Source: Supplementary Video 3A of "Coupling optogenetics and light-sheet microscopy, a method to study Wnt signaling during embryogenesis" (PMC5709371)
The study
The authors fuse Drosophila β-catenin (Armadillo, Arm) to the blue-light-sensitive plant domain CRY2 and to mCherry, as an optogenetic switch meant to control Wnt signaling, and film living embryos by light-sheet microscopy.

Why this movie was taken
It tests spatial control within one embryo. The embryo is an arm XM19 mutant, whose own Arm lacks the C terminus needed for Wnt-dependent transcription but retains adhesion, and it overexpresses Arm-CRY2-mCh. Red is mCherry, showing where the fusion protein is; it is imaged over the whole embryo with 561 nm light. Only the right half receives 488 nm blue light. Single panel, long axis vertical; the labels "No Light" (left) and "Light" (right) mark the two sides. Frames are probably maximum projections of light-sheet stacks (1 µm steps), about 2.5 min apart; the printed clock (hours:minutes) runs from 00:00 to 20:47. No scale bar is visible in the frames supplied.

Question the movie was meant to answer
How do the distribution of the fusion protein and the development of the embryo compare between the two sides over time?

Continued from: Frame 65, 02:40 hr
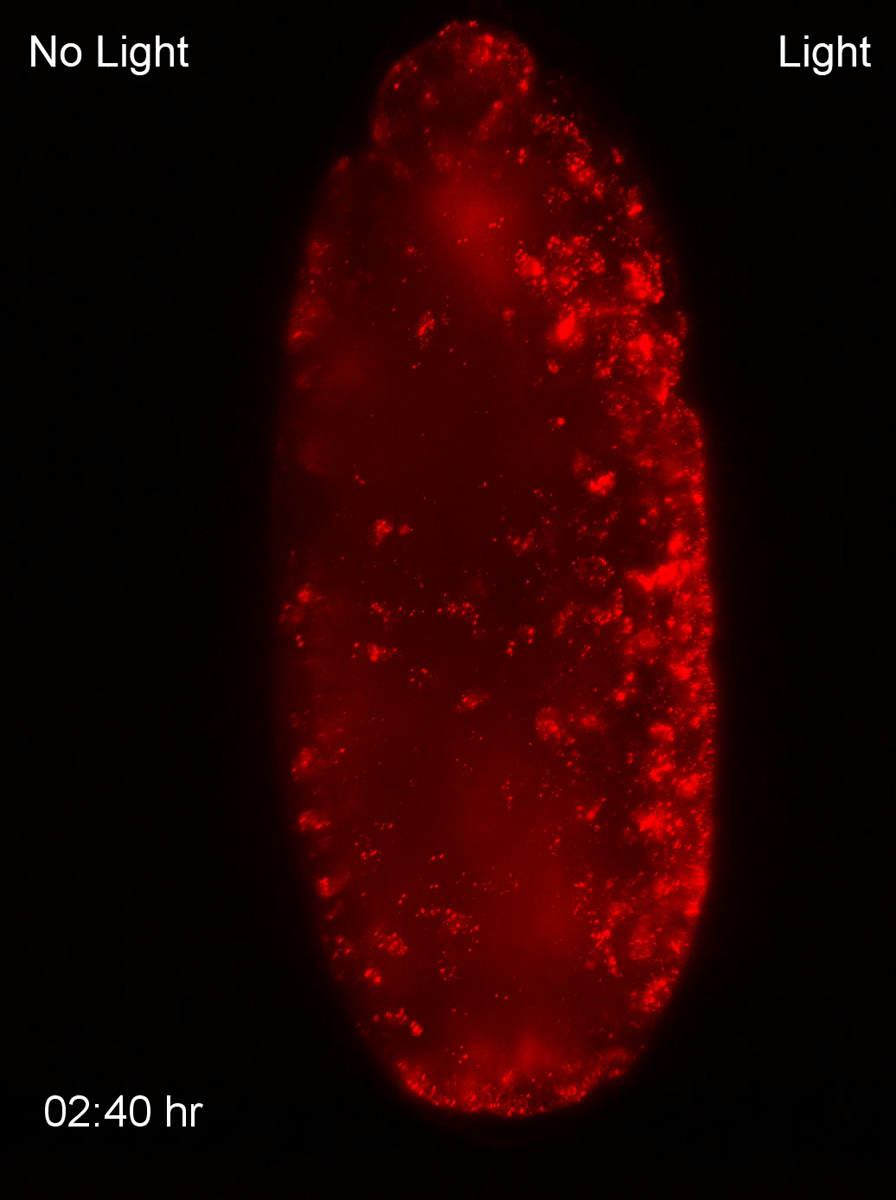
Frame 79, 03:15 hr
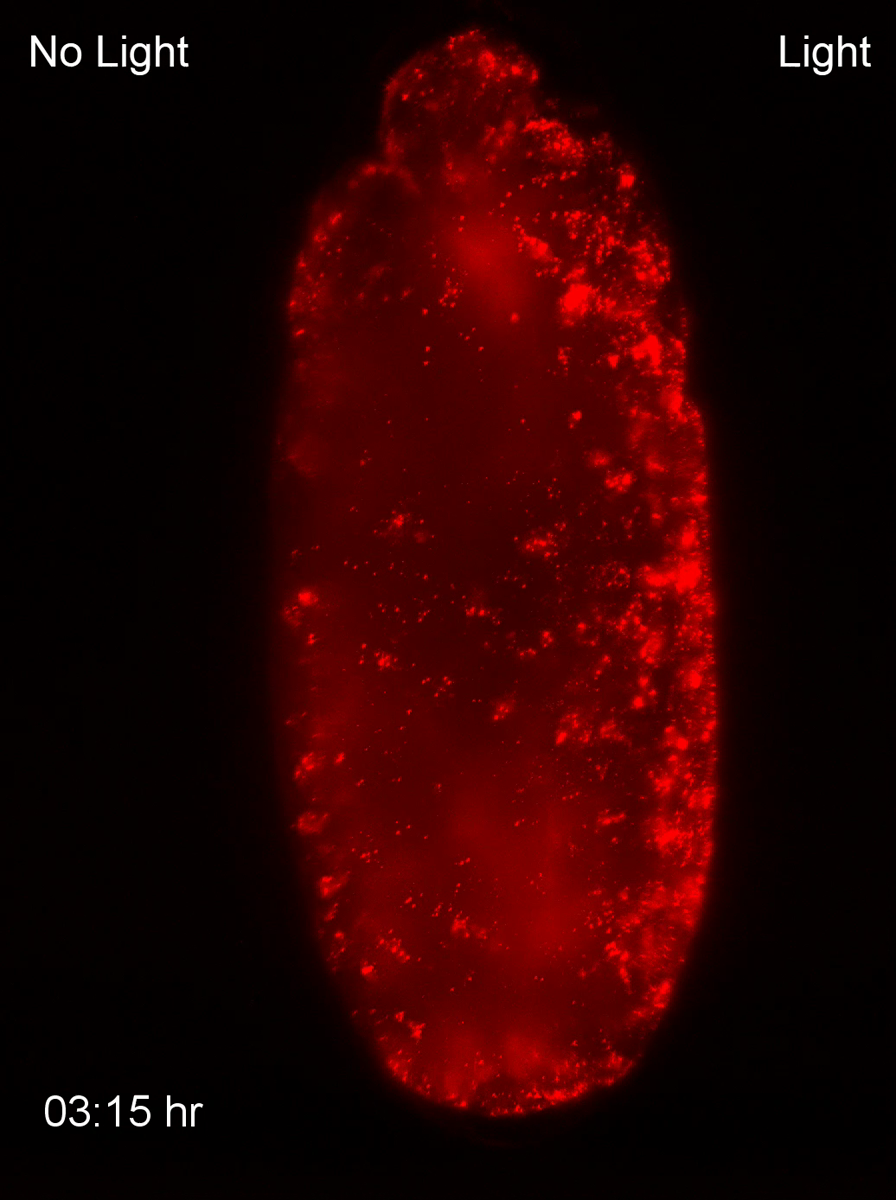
The embryo is reshaping its head and stretching its trunk surface, probably between germ-band retraction and dorsal closure. The head lobe settles slightly back toward the trunk, while the dark-side shoulder beside it rounds up and crowds against it. This could be early head involution, when head tissue folds inward, but no internalisation is visible. On the lit flank, the head–trunk notch gradually becomes shallower, so it now looks like a passing fold more than a lasting defect caused by clustered Arm.

Mid-face patches still travel dorsally while patches on the dark flank barely move. Anterior ones also drift headward and posterior ones slightly tailward, so rigid body roll alone cannot explain the motion.

A dark-side patch behind the head spreads into separate, still sharp puncta, suggesting that its cells or assemblies move apart instead of simply leaving focus. Fine puncta also increase modestly around it. Arm-CRY2-mCh clusters therefore persist without direct illumination, although the lit half remains far denser.

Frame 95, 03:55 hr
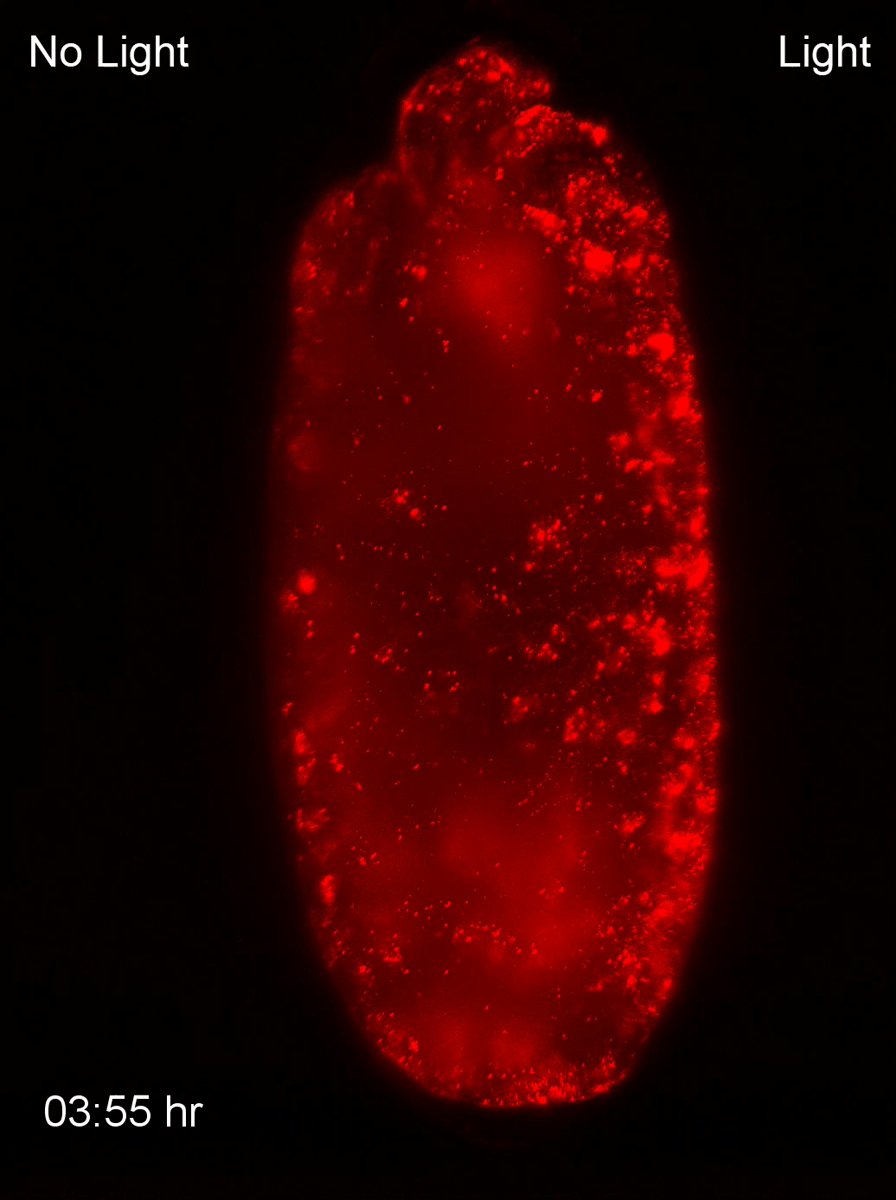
The embryo continues to remodel its head, and the movements now fit early head involution better. The head lobe settles further back and dorsally while lit tissue behind it advances headward, carrying its large Arm-CRY2-mCh patches. In normal embryos a dorsal fold slides forward over the retracting head; this may be its start, but no overlap or internalisation is resolved. The cleft on the dark side sharpens, with a thin mCherry line along it, perhaps junctional fusion in the bent epithelium or folded tissue seen edge-on.

The lit-flank notch smooths out by about 03:42, further weakening the case for a clustering defect. Until about 03:50 mid-face patches stop their drift toward the lit flank and creep mainly headward. In the last few minutes they begin moving together toward that flank, by about 6 µm if the embryo is of typical length, which is more likely the start of a body roll than tissue spreading.

Diffuse haze behind the head becomes rounder and brighter, and posterior haze strengthens. This probably reflects autofluorescent yolk gathered within the developing midgut, so it should not count as fusion-protein gain. The lit-dark difference in puncta barely changes.

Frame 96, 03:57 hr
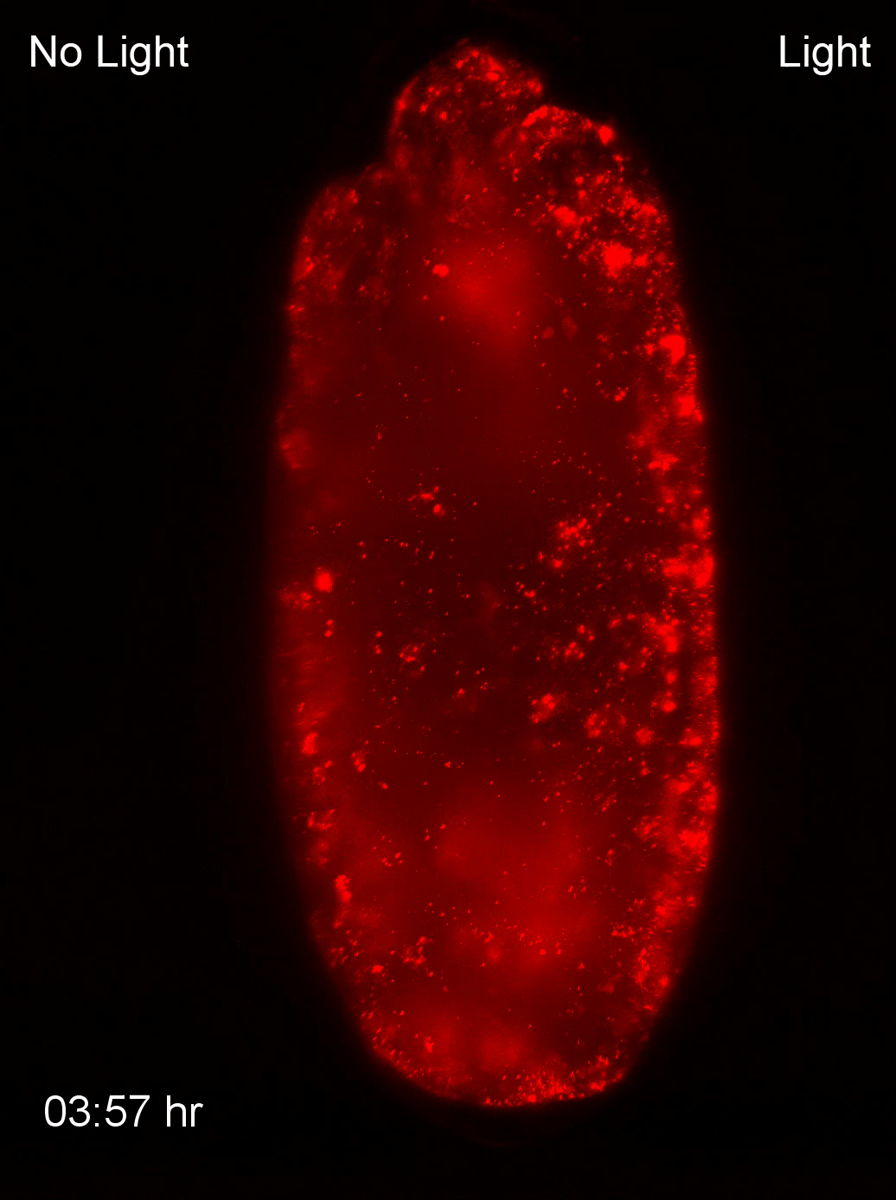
The embryo most likely rolls slightly about its long axis during these two minutes, continuing a turn that had just begun. Surface patches along the trunk jump together toward the lit flank, by about 11 µm at mid-face if the embryo is of typical length and about a third of that near either flank, with almost no headward component. A turn of about 6° predicts this pattern, whereas tissue spreading would be slower and more uneven. The presumed yolk haze behind the head and toward the tail, and the head lobe itself, shift the opposite way, as they would if they lie beyond the rotation axis, although the lobe could also be moving by itself. The trigger is unseen; contraction elsewhere or slippage inside the vitelline membrane are guesses.

The patches keep their puncta and spacing, so Arm-CRY2-mCh neither gathers nor disperses visibly. The roll carries some near-midline cells toward the blue light and brings more dark-flank tissue into view, further blurring the boundary between halves. Some of the earlier apparent dorsal drift may also have been rolling.

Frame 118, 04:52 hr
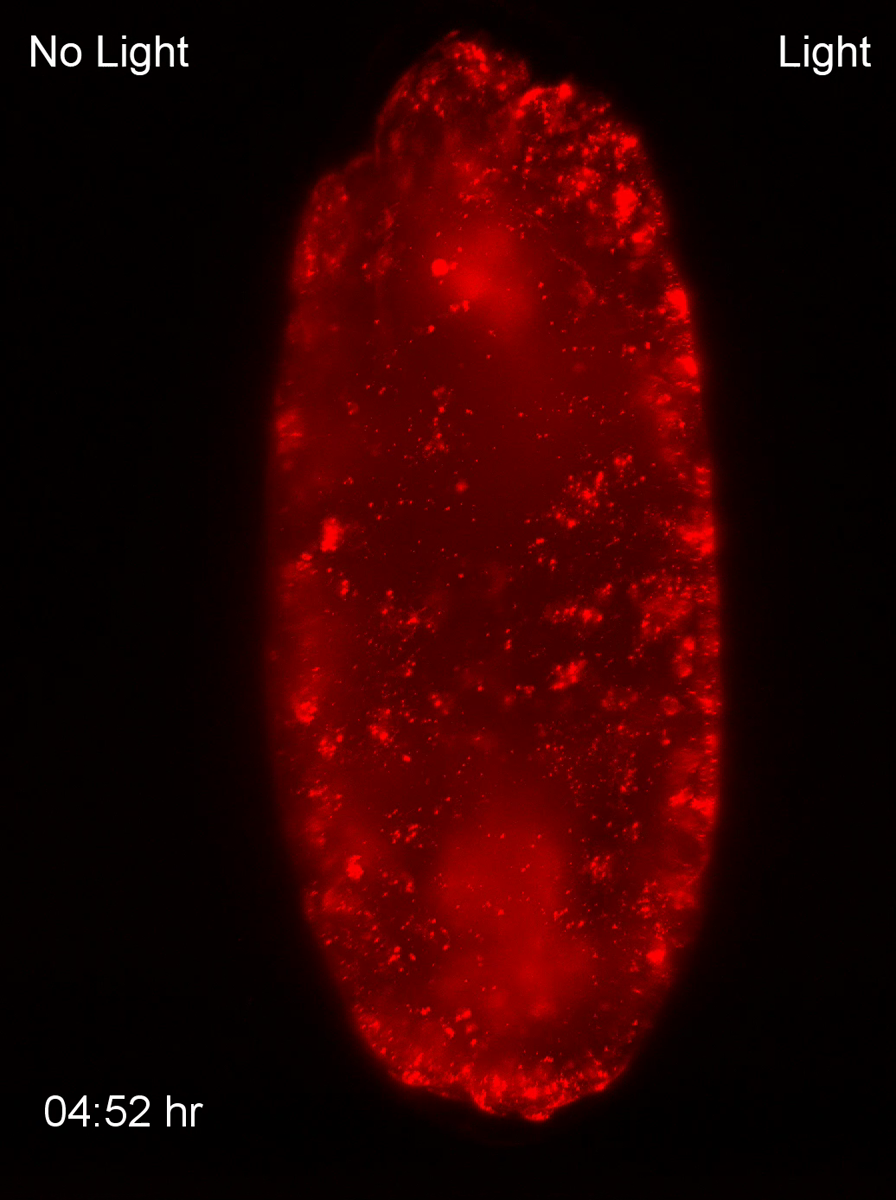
The embryo is probably carrying its anterior epidermis forward as head involution progresses. Arm-CRY2-mCh patches in both halves travel gradually headward, farthest behind the head and least toward the tail, so the trunk surface stretches along its length, the reverse of the gradient during germ-band retraction. Lit tissue climbs beside the head lobe, as an advancing dorsal fold would. The lobe tilts toward the dark side and, late on, moves slightly outward instead of retracting, so internalisation remains unseen.

Presumed yolk haze behind the head barely moves while surface patches slide past, supporting its origin in deeper tissue. A compact spot beside it also stays near the haze as it brightens, so it is probably internal too. Posterior haze becomes a rounder mass, fitting yolk enclosed by midgut. A small punctate bulge develops at the posterior pole, perhaps terminal structures taking shape.

The body roll tails off by about 04:10, adding roughly 8 µm of sideways movement at mid-face. Puncta on the dark half increase by about a quarter, more than half of it during this residual roll and the rest afterwards, while the lit count changes little. Tissue turning into view therefore explains part of the gain; rising fusion protein with scattered-light or light-independent assembly could explain the remainder. The lit flank remains denser.

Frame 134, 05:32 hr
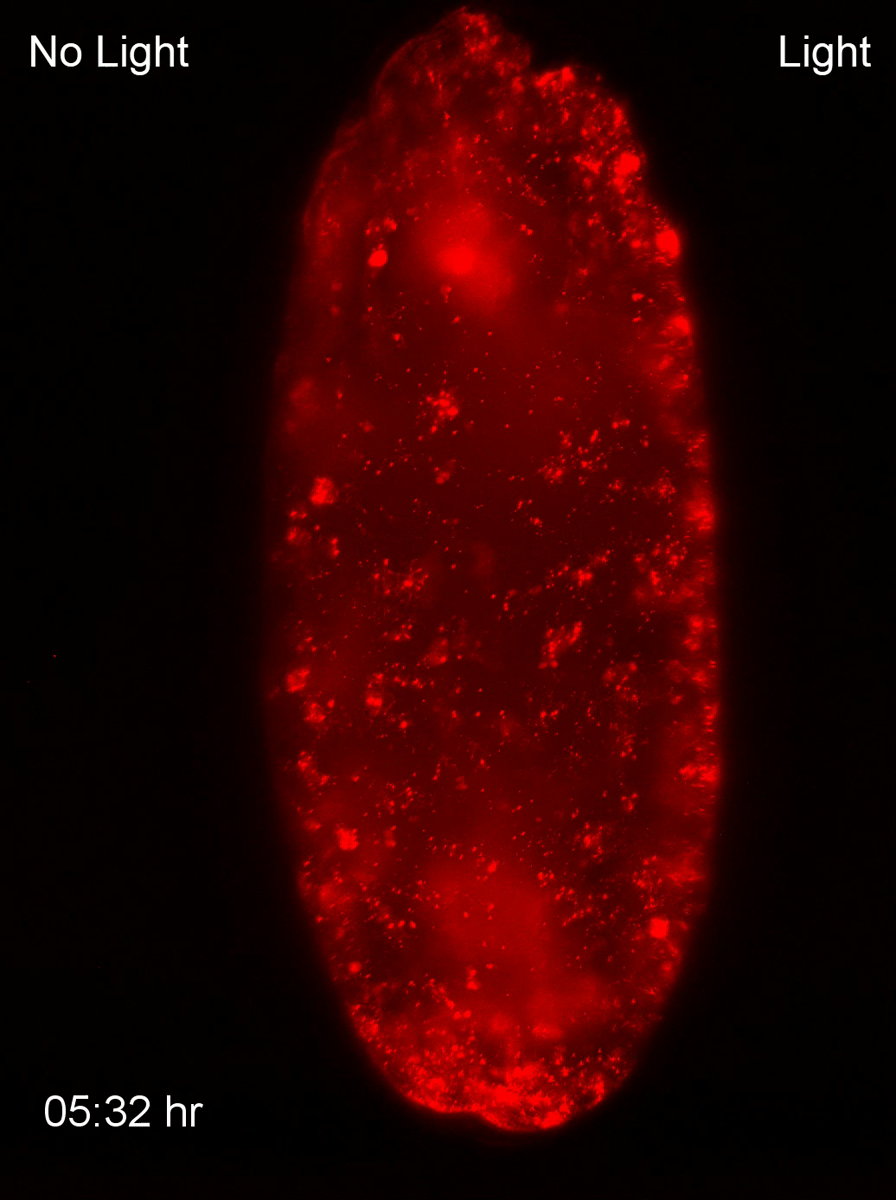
The embryo keeps stretching its surface along the body axis while its head reshapes. Arm-CRY2-mCh patches on both sides travel headward, farthest on the anterior lit flank, while the posterior tip moves slightly tailward. The head lobe pushes outward and the dark-side shoulder merges into its contour, flattening the step between them. This argues against simple head retraction: epidermis may be advancing around the head, but internalisation remains unseen. The dorsal notch beside the lobe persists.

The compact spot I called stationary now slides toward the dark flank, mostly by 05:05, then creeps headward. If the embryo is of typical length, it is about the size of one cell and moves 1–2 µm/min at first. A hemocyte loaded with engulfed fluorescent material is a plausible guess, though gut movement could carry an internal body too.

A near-midline patch on the dark side regathers into a tighter cluster, so its earlier spreading was reversible. Puncta persist in both halves, and lit tissue still moves readily.

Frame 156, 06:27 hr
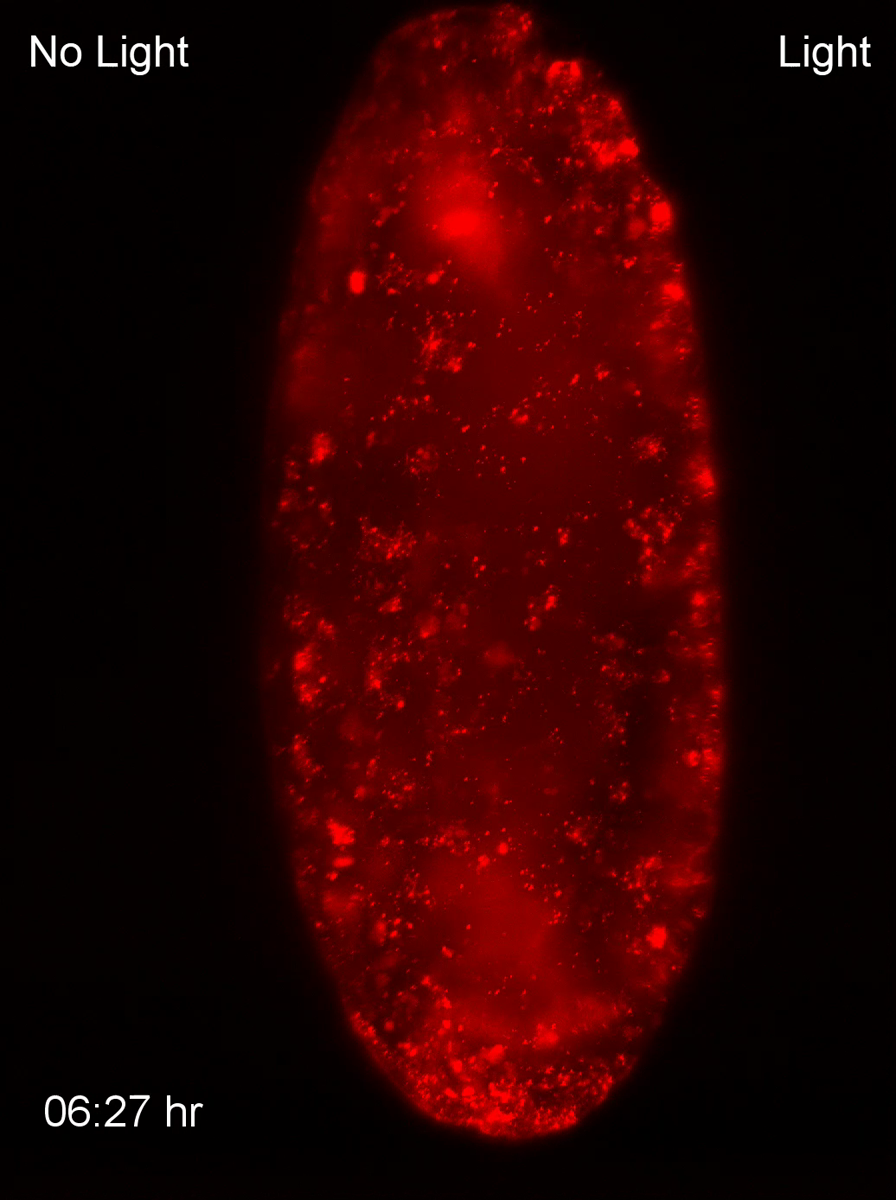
The embryo keeps drawing its anterior epidermis headward, while internal tissue now follows part of the way. Arm-CRY2-mCh patches behind the head travel farthest, mid-trunk ones less and posterior ones hardly at all, so the trunk surface still stretches in both halves. Presumed midgut yolk, earlier almost fixed, now creeps headward at roughly half the speed of the patches over it. The head profile broadens and smooths and the posterior tip rounds off, but the dorsal notch stays open and involution remains unconfirmed.

The compact dark-side body goes the other way, sliding about 10 µm tailward, mostly within the first twenty minutes, then slowing and changing outline while the epidermal puncta pass headward. Its independent, intermittent movement strengthens the guess of a loaded hemocyte over gut contents.

Mid-face patches drift slightly toward the dark flank, probably a small roll back. Puncta are now equally numerous in the two halves, and dark-side clusters look nearly as prominent as lit ones across mid-trunk, so spatially confined clustering is hard to defend there.

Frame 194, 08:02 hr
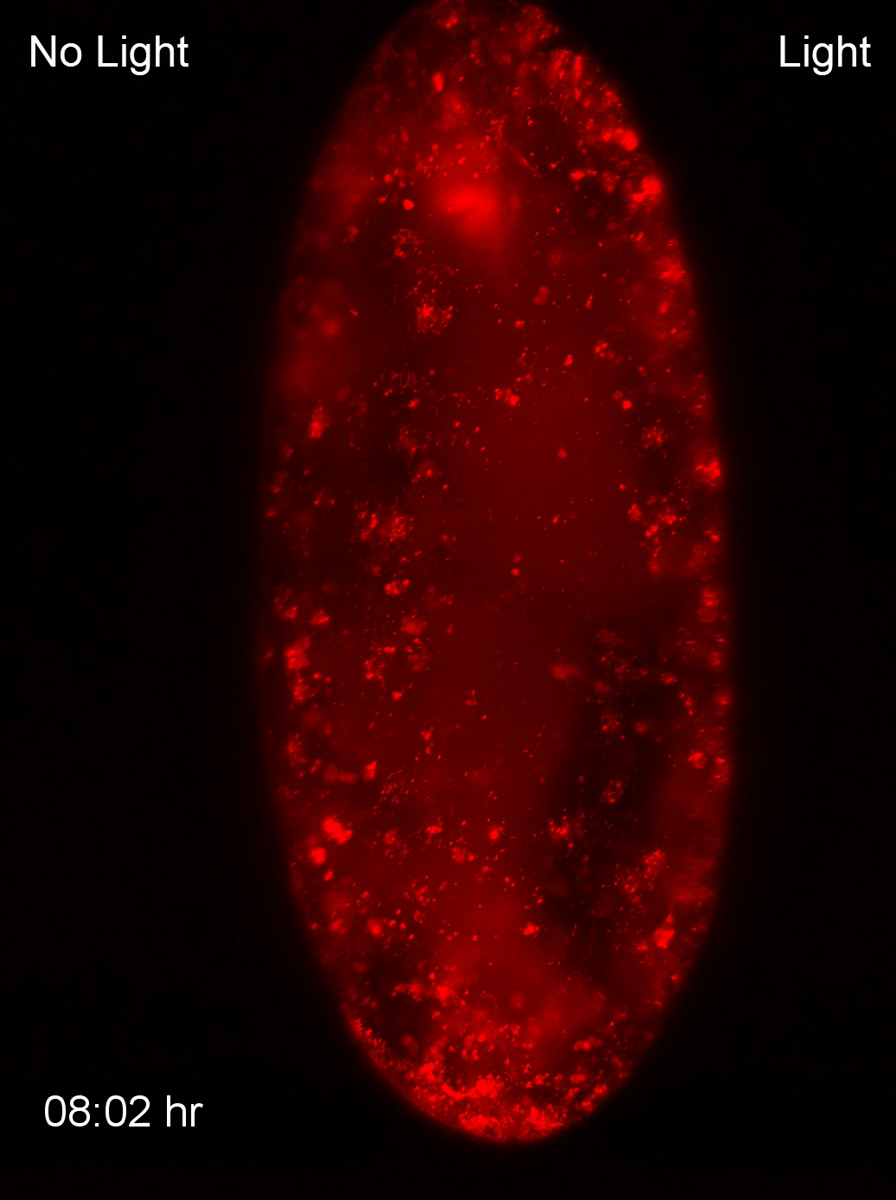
The embryo's midgut is probably gathering its yolk into a central column. Presumed yolk haze now runs more continuously from mid-trunk toward the tail, while a darker gap opens on the lower lit flank from about 07:00. In normal embryos the midgut closes around the yolk at roughly this stage, but no gut wall is visible here.

The surface epidermis still stretches headward, farthest behind the head and barely near the tail, now more slowly. Lit tissue advances into the dorsal step, which largely smooths out; only a small cleft stays near the head tip. This fits progressing head involution and argues against clustering having halted movement.

The compact dark-side body moves tailward and outward after 07:15, then fades by 08:02. It probably sinks out of focus, as a migrating cell could.

At mid-face, fine Arm-CRY2-mCh puncta thin out by more than a third on the lit side of the midline, while those on the dark side hardly change. The loss is therefore not general bleaching; tissue leaving focus as the gap opens, or clearance, could explain it. The dark half now matches or slightly exceeds the lit half in puncta, the opposite of what continuous light-driven clustering predicts.

